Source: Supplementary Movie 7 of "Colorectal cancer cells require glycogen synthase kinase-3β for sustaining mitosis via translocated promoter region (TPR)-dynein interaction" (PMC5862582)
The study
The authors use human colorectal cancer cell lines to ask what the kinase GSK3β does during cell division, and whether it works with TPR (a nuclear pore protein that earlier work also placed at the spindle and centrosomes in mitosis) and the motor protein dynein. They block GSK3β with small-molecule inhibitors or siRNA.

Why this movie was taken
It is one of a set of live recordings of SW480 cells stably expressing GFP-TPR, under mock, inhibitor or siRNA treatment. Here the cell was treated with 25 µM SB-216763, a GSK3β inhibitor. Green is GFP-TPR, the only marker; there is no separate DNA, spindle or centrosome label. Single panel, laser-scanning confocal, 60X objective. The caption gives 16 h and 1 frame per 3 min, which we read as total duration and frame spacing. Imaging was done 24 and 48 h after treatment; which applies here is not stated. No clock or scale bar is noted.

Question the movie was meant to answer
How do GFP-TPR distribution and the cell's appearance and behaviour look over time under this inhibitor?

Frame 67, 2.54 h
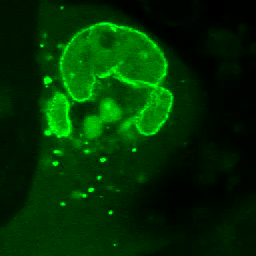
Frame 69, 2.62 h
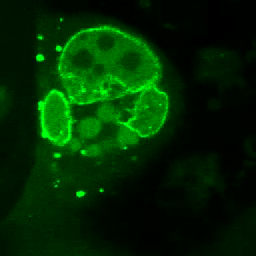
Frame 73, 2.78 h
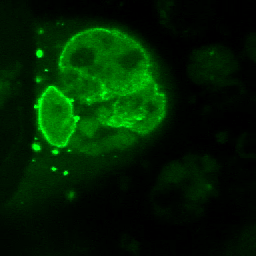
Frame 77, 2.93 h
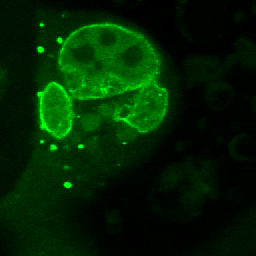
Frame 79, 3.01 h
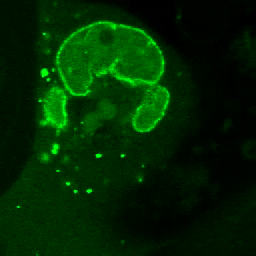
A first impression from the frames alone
Central GFP-TPR bodies dim faster than the adjacent nuclei when nearly the same section returns. Seen: at 2.54 h (frame 67) the two rounded bodies are about as bright as nucleoplasm. At 3.01 h (frame 79) the large nucleus shows almost the same kidney outline, spur and flanking bodies, so the section is nearly matched, yet the central bodies are much fainter while the nucleus loses far less. They look progressively weaker in between, although depth changes there. Later they remain as a faint haze. The notes discuss their missing rim but not this selective loss. Inference: a small closed compartment with little TPR exchange would bleach without being refilled. Ruptured micronuclei could leak soluble TPR, or condensates could dissolve. A small remaining depth difference is the plain alternative. The loss may say more about what these bodies are than the absent rim does.

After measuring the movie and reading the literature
Two glowing blobs between nuclei fade unusually fast
In one drug-treated cancer cell, two rounded glowing blobs lying between the nuclei lost more than half their light in about half an hour while the nucleus beside them lost about a seventh, and one-colour images cannot tell whether light damage to the dye or biology is the cause.

First, the limits: this is 1 cell, 2 bodies, one colour and no z-stack. The tests that would identify the cause cannot be run here, and no tool calls remain.

The SW480 cell has one large kidney-shaped nucleus and two small ones. In the hollow between them lie two rounded bodies lacking the TPR rim of a nucleus. The first image is frame 67, after a title card. Focus drifts away and returns, giving four nested matched pairs. Both bodies lose more light than the nucleoplasm in 4 of 4 pairs. In the widest, frames 67 to 79, they keep 43-47%, nucleoplasm 86%, rim 75% and both small nuclei 91%. They start about 1.7 times brighter than nucleoplasm and end slightly dimmer, a reversal that display scaling cannot create. The observation is confirmed.

Several measurements limit it. Clear excess over the rim appears in 2 of 4 pairs, the two least well matched, and not after frame 79. From 70 to 75 the bodies keep more than nucleoplasm. Cytoplasm drops to 55-62% in three pairs, so depth is not perfectly matched. The steepest fall coincides with refocusing. One body narrows from 19 to 16 to 13 pixels and a third small body behaves inconsistently. Depth alone is still unlikely, since the start brightness never returns at any later depth sampled.

My favoured inference, at about 45%, is faster bleaching of a different extranuclear pool, perhaps degradative vesicles or natural fluorescence. The decline begins with the first posted image and slows. The reader's closed, unrefilled compartment remains possible at about 20%: it fits the pairs in which bodies track the rim, but not the widest pairs. Dissolution and leakage are less likely but not excluded. I therefore cannot tell which interpretation is right.

The bodies recur in 0 of 5 other movies. Looser comparisons split: mock extranuclear material fades slightly faster than rim, the AR-A014418 cell's central mass does not, and the SB-216763 centrin movie is confounded by focus and saturation.

The parts of the paper read do not report the bodies or their fading. Two fixed SB-216763 interphase cells stained for TPR show none. Another shows unexplained green spots beside its nuclei in the GSK3β channel. Differential bleaching is ordinary; the nearest example found, retinal lipofuscin, was seen only as an abstract. The practical value is small: brightness in these movies should not be read as TPR amount without a bleaching control. A spectral scan and an illumination pause would be the useful next tests.

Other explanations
Closed pool, ordinary bleaching, no refill (about 20%). For: bodies match the rim in 2 of 4 pairs and fade no faster than it after frame 79. Against: they exceed rim loss in the two widest pairs; small nuclei spared. The rim as a slow-exchange standard is background knowledge, not found in the paper opened.

Residual depth or body movement (about 15%). For: cytoplasm shows imperfect matching; steepest loss coincides with refocus; body 2 narrows. Against: no recovery at any later depth sampled (frames 78-137; frame 77's high value in a check probably comes from the adjacent nucleus); body 1 width stays 18-19 px.

Dissolution or degradation (about 10%). For: body 2 narrows; TPR is degraded over days in the paper (Fig 5C). Against: body 1 does not narrow; loss begins at the first posted image. Puncta persist by eye only, partly saturated.

Leak from ruptured micronuclei (about 6%). For: multinucleate cell, no rim. Against: bodies start brighter than nucleoplasm; graded joint decline; cytoplasm does not rise, though the test is insensitive.

Drug fluorescence in vesicles (about 4%). For: maleimide compound (recalled); the SB-216763 interphase cell in Fig 3A appears to have bright green spots beside its nuclei in the GSK3β channel, unresolved and possibly centrosomes. Against: by eye no such bodies in dim neighbours or Movie 3.

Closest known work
Nearest opened: PMC5862582 (source), TPR falls over 24-72 h by proteasomal loss; here two extranuclear bodies fade within about 36 min. PMC3258255 opened by keyword only: TPR localisation, no FRAP of TPR found.
Search abstracts only, not opened: PMC4569084, photobleaching of retinal lipofuscin fluorophores, closest in kind; PMC2868057, compartment-dependent GFP-synuclein mobility; PMC8080619, micronucleus rupture; PMC10308366 and PMC8716781, nucleoporin foci.
Left as new: only the selective fading of these two bodies in one cell; that fluorophores bleach at different rates is established knowledge. The absence of a print match is from limited searches.

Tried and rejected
Repeated frames (none in 67-110), body saturation, and display scaling (order reverses) rejected. Red/blue channels carry no spectral information. Body 1 tracking at 69-76 is contaminated by the right nucleus; frames 81, 84, 91 are depth jumps and were left out of the fit. Biexponential (rms 4.9) beat single exponential to zero (11.9) but has more parameters and is depth-confounded. The patch null was not clean. My first draft's claims that excess loss exceeds the rim generally, that widths are unchanged, and that neighbouring bodies fade consistently were too strong and are withdrawn. So is the argument that the two small nuclei plus rim nearly exclude a closed pool.

